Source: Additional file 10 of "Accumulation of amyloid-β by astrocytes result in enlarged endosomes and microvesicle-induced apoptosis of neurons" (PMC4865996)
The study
The authors add amyloid-β 42 (Aβ42) protofibrils, a soluble aggregated form of the peptide, to mixed cultures of mouse brain cells and test how the different cell types handle it and are affected by it. The cultures are made from neural stem cells of embryonic day 14 C57/BL6 mouse cortex, differentiated for seven days into astrocytes, neurons and oligodendrocytes, without microglia.

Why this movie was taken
It is a late, close-up recording of living cells at day 5 after Aβ42 protofibril addition (standard treatment 0.1 µM for 24 h, then washing). Single greyscale light-microscopy panel from a live-cell recorder at 37 °C; no fluorescent marker is visible in the frames supplied. In these cultures the authors recognise astrocytes by a 'sunny side up egg' shape, large nucleus and multi-vesicular cytoplasm, and neurons by oval cell bodies, distinct axons and active migration. No cell is labelled in the frames. Images every 5 min; no clock printed. Scale bar 10 µm.

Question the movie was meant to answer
What, if anything, changes in the shape and internal structure of the astrocytes over time after protofibril exposure?

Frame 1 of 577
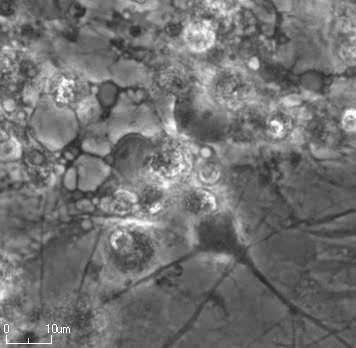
This culture contains astrocytes, neurons and oligodendrocytes but no microglia, so clearing aggregated peptide and dead cells falls largely to the astrocytes. In other work on such cultures, astrocytes engulf Aβ42 protofibrils but store rather than degrade them (PMC5875007), although phagosomes and endosomes should acidify and fuse with lysosomes to digest their contents. The test here is whether astrocytes keep a stable shape and vesicle system five days after exposure.

The culture is already heavily laden at the start. Flat, thin cytoplasm, probably astrocytic, spreads beneath the other cells, and one region is crowded with smooth, pale compartments up to about 10 µm across, pressed together with only thin dark cytoplasm between them. These could be swollen vacuoles, although gaps enclosed by cell processes would look similar in unlabelled cells. Nearby lie round, granular, refractile bodies. In the study's recordings with fluorescent Aβ42, bodies of this look carry most of the label, so these probably hold Aβ too; whether they lie inside the astrocyte cannot be told from one frame. Lower down, a compact cell body sends out several long, tapering, branched processes, so it is probably a neuron, though an oligodendrocyte is possible. Its intact processes suggest that it is still alive beside the vacuolated region.

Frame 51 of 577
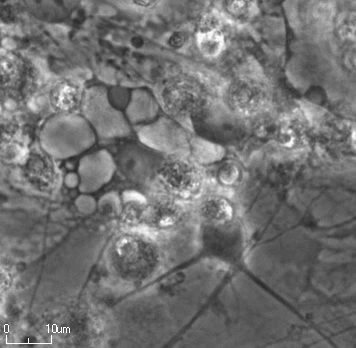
Within about fifteen minutes, if each newly recorded image is one 5-minute interval, the pale compartments reorganise while most of the granular bodies persist. The largest compartment swells from about 75 to 85 µm² in outline and rounds from an angular shape, and the broad pale area beside it is now divided into several compartments by thin cytoplasmic strands. Convex, taut outlines favour fluid-filled vacuoles over gaps between processes, at least for the rounded ones; the elongated ones remain ambiguous. Such fast reshaping fits soft, fluid-filled structures.

The two smooth grey domes bordering these compartments each contain a dark spot, so they are probably nuclei with nucleoli, which would place the vacuoles in the bodies of one or two large, flat cells, likely astrocytes. In other cells, late endosomes and lysosomes swell into large vacuoles when they draw in salt and water (PMC10803372); that could act here, but no fusion or marker shows it. The granular bodies' persistence over minutes says little about digestion. The probable neuron keeps its body and main processes, while finer processes nearby rearrange.

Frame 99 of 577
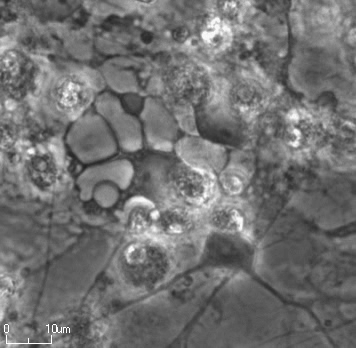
The vacuolated cell, probably an astrocyte, keeps remodelling its large compartments over about ten minutes without clearing them. The compartment below the largest one becomes a lobed cap moulded around a small round neighbour, while tiny vacuoles beside it disappear. Fusion would explain the loss of the tiny ones, but the five-minute gap between images hides the event, so movement out of focus remains possible. One deformable body indenting another favours separate, membrane-bound, fluid-filled vacuoles over simple gaps.

The largest compartment has become more angular again and crowds closer to the nucleus, so its outline does not simply keep rounding; packing pressure probably sets its shape. New pale outlines also appear above the cluster.

The granular bodies persist, including one under a thinning, crescent-shaped compartment, though ten minutes is too short to judge digestion. The probable neuron keeps its main processes, though one now bends, and a fine branched process beside it is no longer visible, having retracted or moved.

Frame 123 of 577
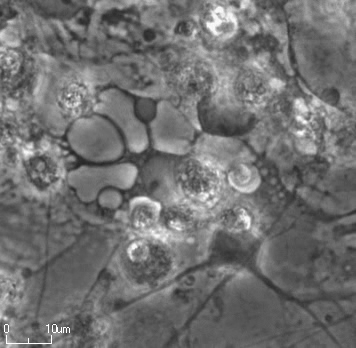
The vacuolated cell, probably an astrocyte, keeps exchanging space between its large compartments within about five minutes without emptying them. The largest is a smooth oval again, so its angularity was temporary and depends on how hard its neighbours press. Near the second nucleus, the partition between two pale compartments is gone and one broad compartment fills the area. Fusion is the simplest reading, but only one new image separates the two states, so a wall tilting out of focus is possible. The pale outlines above the cluster have largely faded, either removed or moved out of focus.

A granular body at the edge of this area now sits within a round, clear compartment. This favours engulfed material in a fluid-filled phagosome, though overlap in depth could mimic it. The other granular bodies persist, as expected over so short a time.

The probable neuron keeps its main processes, and one now shows a side branch, either new growth or a crossing process.

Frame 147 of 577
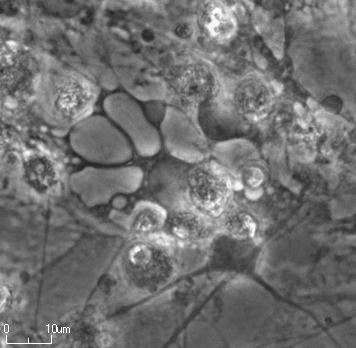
The vacuolated cell, probably an astrocyte, redistributes and adds fluid in its compartments within about five minutes rather than emptying them. The largest compartment broadens slightly and its elongated neighbour becomes a smooth, round-ended rod. The small round vacuole beneath them shrinks from about 5 to 3 µm, while the lobed compartment beside it grows from about 87 to 106 µm² in outline and its notch becomes shallower. That matched change strengthens the case for separate, deformable vacuoles. The small one may have passed fluid or membrane to its neighbour, though its own loss is too small to account for all the gain; part of it may also have left focus.

The granular body that sat in a round, clear compartment now has a tighter rim, with a separate bright vesicle below it. A phagosome shrinking or splitting by membrane fission would fit. The body itself remains, as do the larger granular bodies.

The probable neuron keeps its body and main processes. Its side branch is no longer visible, so it was either short-lived or a passing process.

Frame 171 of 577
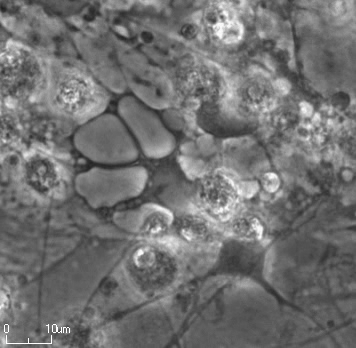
The vacuolated cell, probably an astrocyte, now both joins and subdivides its compartments within about five minutes. Between the two nuclei, the smooth leaf-shaped compartment has become a cluster of scalloped lobes. This could be vacuole fission, or partial collapse with smaller vacuoles crowding in. Its domed neighbour has spread into a broad, angular compartment, perhaps taking up the freed space.

Below the cluster, the hood over a granular body is now continuous with the small pale compartment beside it, and the small round vacuole nearby has vanished. Fusion fits, though only one new image separates the two states and the route is hidden. The overlying compartment loses its notch, as expected once the vacuole stops pressing on it.

The pale outlines above the cluster are distinct again, so they had probably only moved out of focus.

The large granular bodies persist through this quick remodelling, which is too short to test their digestion. The probable neuron keeps its body and main processes.

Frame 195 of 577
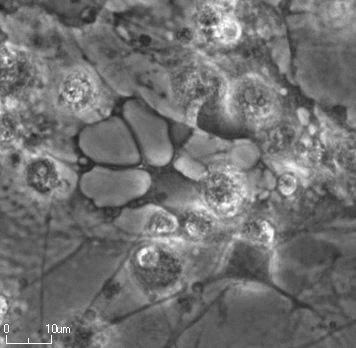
The vacuolated cell, probably an astrocyte, reverses much of its recent subdivision within about five minutes. Between the two nuclei, the scalloped lobes have given way to a smooth, short rod and a broader pale area, so the earlier break-up did not last. Re-fusion would explain this; in other cells, lysosomes repeatedly fuse and divide, and the balance sets their number and size (PMC8610251). Lobes could also have left focus between the two images. A round vacuole about 7 µm across now stands out at the far end of this area, while the pale compartment beside the large granular body is replaced by several smaller vesicles. Swelling and fission may therefore occur side by side, with no net emptying.

The three largest compartments barely change. Below them, the granular body now sits inside the rounded end of its compartment, which strengthens the case for engulfment, and the other large bodies persist.

The probable neuron keeps its body and lower processes, but its upper process toward the vesicle-rich area is no longer distinct, having retracted, moved or left focus.

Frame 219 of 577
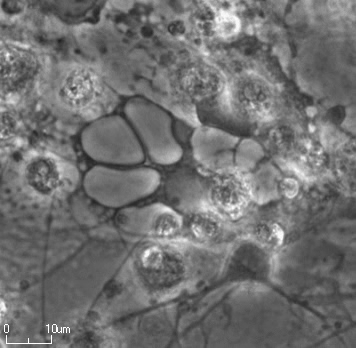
The vacuolated cell, probably an astrocyte, shifts back toward fewer, larger compartments within about five minutes. Between the two nuclei, the short rod and the pale area beside it have given way to one broad compartment about 10 µm across. A thin strand enters it from the wall shared with the smaller vacuole next door and ends blindly. This could be the remnant of a partition after incomplete fusion, though a membrane fold or a new septum would look similar. Beside the large granular body, one angular compartment replaces the cluster of small vesicles, so that earlier subdivision was also short-lived. Swelling of one vesicle is an alternative to fusion, as nothing was recorded between these two images.

The three largest compartments enlarge slightly, about 10% in outline and most clearly the elongated one; the lower one loses its scalloped edge and becomes a smooth bean, consistent with filling. The granular bodies remain through the consolidation. The probable neuron keeps its main processes, but its body looks rounder.

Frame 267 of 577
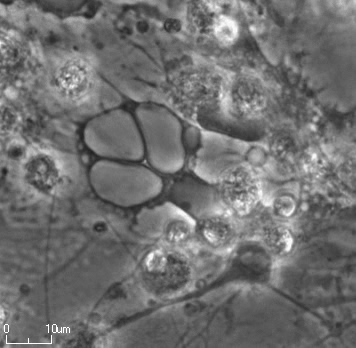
The vacuolated cell, probably an astrocyte, relaxes its large compartments into rounder shapes over about ten minutes while smaller ones shrink. Between the two nuclei, the smaller vacuole rounds up and contracts from about 6 to 4 µm. The blind strand beside it fades and separates from its wall without dividing the broad compartment, which favours a leftover partition or membrane fold over a new septum. The shrinking vacuole probably loses water or membrane, though part of it may have left focus.

The elongated compartment loses its concave side and the bean below fills out into an oval, while their outlines grow only slightly, so they are mainly rounding, consistent with less pressure from neighbours or a little more fluid inside. Farther down, the compartment holding a granular body shortens and turns scalloped at one end, perhaps by losing membrane in small vesicles. The granular body stays inside it, and the other large bodies also persist.

The probable neuron shows a clearer nucleus and keeps its main processes; one looks thicker, while finer ones nearby fade.

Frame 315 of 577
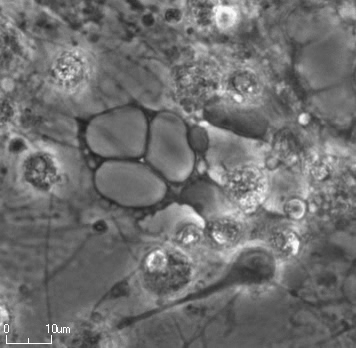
The vacuolated cell, probably an astrocyte, further consolidates its smaller compartments over about ten minutes while the three largest persist and enlarge slightly. Between the nuclei, the 4 µm round vacuole disappears first. The wall above the compartment beside the large granular body is then lost, leaving one broader pale space. Fusion fits, though collapse or movement out of focus could also remove these outlines. The blind strand is gone, supporting a leftover partition or fold. Below, the compartment holding a granular body loses its scalloping, then regains it along its upper edge, so that change is reversible within minutes.

One granular body above the upper nucleus becomes more compact, with a bright vesicle beside it, perhaps through condensing or a shift in focus. Most others persist.

The probable neuron changes most clearly: its body becomes rounder with a stronger phase halo, one lower process thins and beads, and the opposite one thickens and now ends bluntly. It is probably retracting, either to migrate or from early injury.

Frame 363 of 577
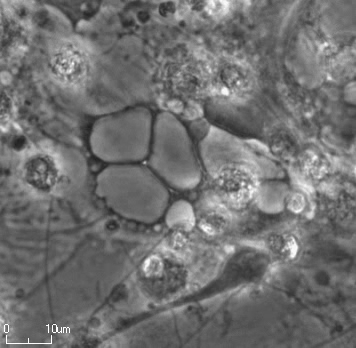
The vacuolated cell, probably an astrocyte, begins to swell its largest vacuoles over about ten minutes as a smaller one contracts. The scalloped compartment over a granular body first smooths into a dome, then contracts to about 6 µm, leaving that body mostly outside its outline. This weakens my reading that it was engulfed there. As it contracts, the lowest of the three large vacuoles swells from about 10 to 13 µm across its short axis, with its outline growing from about 120 to 150 µm², and becomes scalloped on one side. Its neighbour's fluid, or fusion of the tiny vesicles along its edge, could supply it, but the gaps between images hide the route.

Beside the large granular body, a round vacuole about 8 µm across appears, then flattens against the pale compartment above. The returning wall fits fission, or a partition that had only left focus. The lower supposed nucleus fades, making that identification less secure. Most granular bodies persist.

The probable neuron flattens, loses much of its halo and extends its blunt process, so its retraction was reversible and early injury looks less likely.

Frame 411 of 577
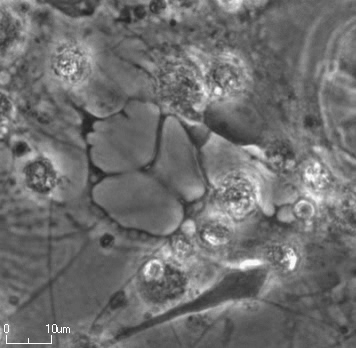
The vacuolated cell, probably an astrocyte, swells its three largest compartments quickly and starts to open the walls between them, all within about ten minutes. Their summed outline grows by about 30%, from roughly 400 to 520 µm². In the same steps, the round vacuole below the cluster contracts from about 6 to 5 to 3 µm, and the one beside the large granular body from about 7 to 5 to 4 µm. These losses are far smaller than the gain, so transfer alone cannot explain it; fluid uptake, fusion with other vesicles or flattening must add to it.

The wall between the upper and lower vacuoles is sharp and complete at first, then loses its middle in the first step, leaving a gap of about 3 to 4 µm that persists in the second. Fusion fits, though a wall tilting out of focus is possible. The partition between the lower vacuole and the narrowing wedge beside it fades next. The upper vacuole becomes scalloped, either by joining small vesicles or by folds in slack membrane, and the lower loses its notch.

Most granular bodies persist. The probable neuron stays attached and becomes flatter and more angular, a sign of continued shape remodelling rather than collapse.

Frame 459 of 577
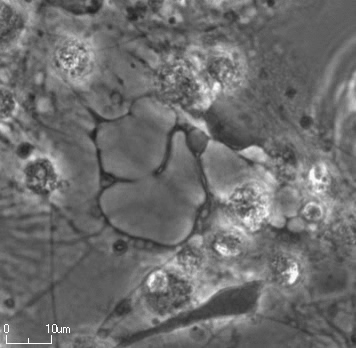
The vacuolated cell, probably an astrocyte, now appears to join its largest compartments into one. The thinned partition between the wedge and the lowest vacuole fades almost completely in the first step, leaving one heart-shaped space about 25 µm across. It stays open five minutes later, which favours fusion over a wall briefly tilted out of focus. The gap already present in the wall against the upper vacuole also persists, about 4 µm wide with a stub on each side, so all three are probably connected, this second opening following the first within about ten minutes. Yet the space has not rounded up, as a free fused vacuole would be expected to. Cytoplasm or cytoskeleton may hold the stubs in place, or these could still be gaps between processes.

Subdivision continues nearby: beside the large granular body, the finger first broadens, then gives way to small round vesicles, probably by fission. The upper vacuole loses its scalloping.

Most granular bodies persist beside the merging vacuoles. The probable neuron loses its remaining bright edge, consistent with further flattening.

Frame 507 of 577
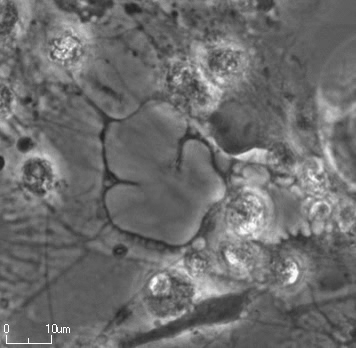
The vacuolated cell, probably an astrocyte, widens the opening between its largest compartments over about ten minutes. The upper stub of the broken wall shortens, mainly in the second step, and the gap between the two stubs widens from about 4 to 9 µm. A retracting wall strengthens the case for fusion over tilting, and supports the reading that all three compartments are joined. The shared space still grows a little, from about 550 to 600 µm² in outline, and bulges toward the large granular body, but the remaining stubs keep it lobed.

On that side, the pale compartment above the granular body is first divided by a strand, then replaced by several small lobes, consistent with fission or collapse under pressure. The neighbouring compartment broadens and gains a row of finger-like lobes where separate round vesicles had been. Those vesicles may have fused with it without rounding in, though membrane folding could look similar.

The large granular body now has smooth, rounded rims, perhaps a tighter phagosome or only phase halo. The probable neuron's blunt end shortens and tapers.

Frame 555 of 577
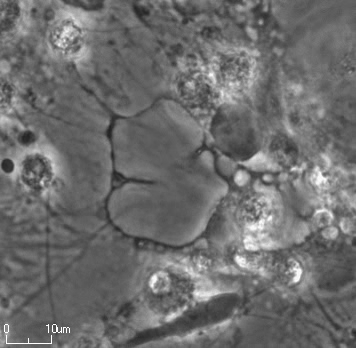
The vacuolated cell, probably an astrocyte, keeps smoothing its merged space, which has stopped enlarging at about 590 µm². The upper stub retracts from about 7 to 3 µm, mostly in the first of two steps over about ten minutes, while the opposite stub persists and even lengthens slightly. Loss of the upper wall fits membrane being absorbed into the outer boundary after fusion. The persistent stub suggests local anchoring, perhaps by cytoskeleton, though a retracting process between cells could look similar.

Beside the large granular body, the finger-like lobes first become fewer and broader, then give way to a smoother edge with separate round vesicles nearby. Some lobes probably merge back while others pinch off. The lobes above that body are also replaced by small, separated vesicles, consistent with fission or shrinkage.

The granular body loses its distinct rounded rims but persists, so the tight-phagosome reading is weaker. The probable neuron draws its blunt end into a rounded spindle but keeps its opposite process.

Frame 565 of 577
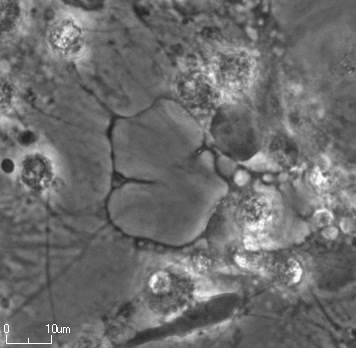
The vacuolated cell, probably an astrocyte, shows no change because no new image of it was recorded in this interval. The merged space, its stub, the vesicles, the granular bodies and the spindle-shaped neuron are the same down to fine texture, so this cannot show that the fused vacuole has stabilised or that digestion has stopped.

The whole sequence holds 25 recorded images, so at the stated 5 minutes each it covers about two hours of day 5. On that scale the compartments remodel within minutes and the three largest join over some ten to fifteen, which fits fluid movement and membrane fusion. Two hours is too short for the persisting granular bodies to show failed digestion; storage for days is known only from other work on these cultures (PMC5875007).

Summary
Without microglia, clearance in this culture falls largely to astrocytes. In other work on such cultures they engulf Aβ42 protofibrils but store rather than degrade them (PMC5875007). Here the probable astrocyte already holds clear compartments up to about 10 µm across at frame 1. Small compartments divide, rejoin and vanish from one image to the next, while three large ones persist and slowly enlarge, from about 290 to 360 µm² in summed outline between frames 147 and 315. They then swell to about 520 µm² by frame 411, far more than the shrinking vacuoles nearby lose, so fluid uptake, fusion with other vesicles or flattening must contribute. The wall between the upper and lower vacuoles opens first, by frame 387, and the partition of the wedge beside them follows by about frame 435. One stub retracts through frame 555, leaving a shared lobed space about 26 by 33 µm that stops growing near 590 µm². Most granular bodies persist. The multipolar probable neuron rounds up, flattens again, loses distinct processes and ends as a spindle.

The movie holds 25 images, each shown for about 24 frames. At the stated 5 minutes per image it covers about two hours, with the first wall opening after roughly 80 to 85 minutes.

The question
The movie answers this partly. The probable astrocyte changes strongly inside within two hours: separate large compartments (frames 147 and 267) swell (frames 363–411) and appear to merge into one lobed space (frames 387–555), while smaller ones continually re-form. Its outer shape is less clear because its borders cannot be traced. The cell is not seen to die.

The study's recordings with fluorescent Aβ42 help to read this. There, similar clear compartments with small vesicles along their rims grow to giant size; their interiors look little brighter than the surrounding cytoplasm, while granular bodies like these carry most of the label. So the granular bodies here probably hold Aβ, and the clear spaces probably hold mainly fluid. Cell identity and the nature of the space remain uncertain, since the final angular outline, with cords running outward from its corners, could also be a gap between processes. There is no untreated control or pre-exposure recording, so the movie cannot attribute the change to protofibrils.

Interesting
1. The three vacuoles swell by about 40% in outline between frames 339 and 411, while their walls begin to open. In other cells, late endosomes and lysosomes swell when they draw in salt and water, which probably also hinders digestion (PMC10803372). Swelling might thin the walls until they fuse, or fusion of vesicles might drive the swelling. The growth is clear in outline; volume is unknown. LAMP1 and a membrane dye in 3D, with an extracellular dextran and a proton-pump inhibitor, would separate these and exclude an extracellular gap.

2. The merged space stays lobed and keeps a wall stub through frame 555. Cytoskeleton might tether a fused vacuole, or processes might border a gap. I am moderately confident of the opening, less so of fusion. An actin label during wall loss would test this.

3. Most granular bodies survive while nearby compartments remodel, and one first seen inside a compartment later lies outside it (frame 363). They could be stored cargo, or Aβ-rich debris outside the cell. Two hours cannot show failed digestion. pH-sensitive and labelled Aβ, followed for days with untreated controls, would.

4. The probable neuron becomes a spindle and its body ends nearer the large granular body below the vacuoles (frames 411–555). This could be migration or process withdrawal under stress. The shape change is clear; the cause is not. A neuronal label with calcium and caspase reporters, compared near and far from vacuolated astrocytes, would help.

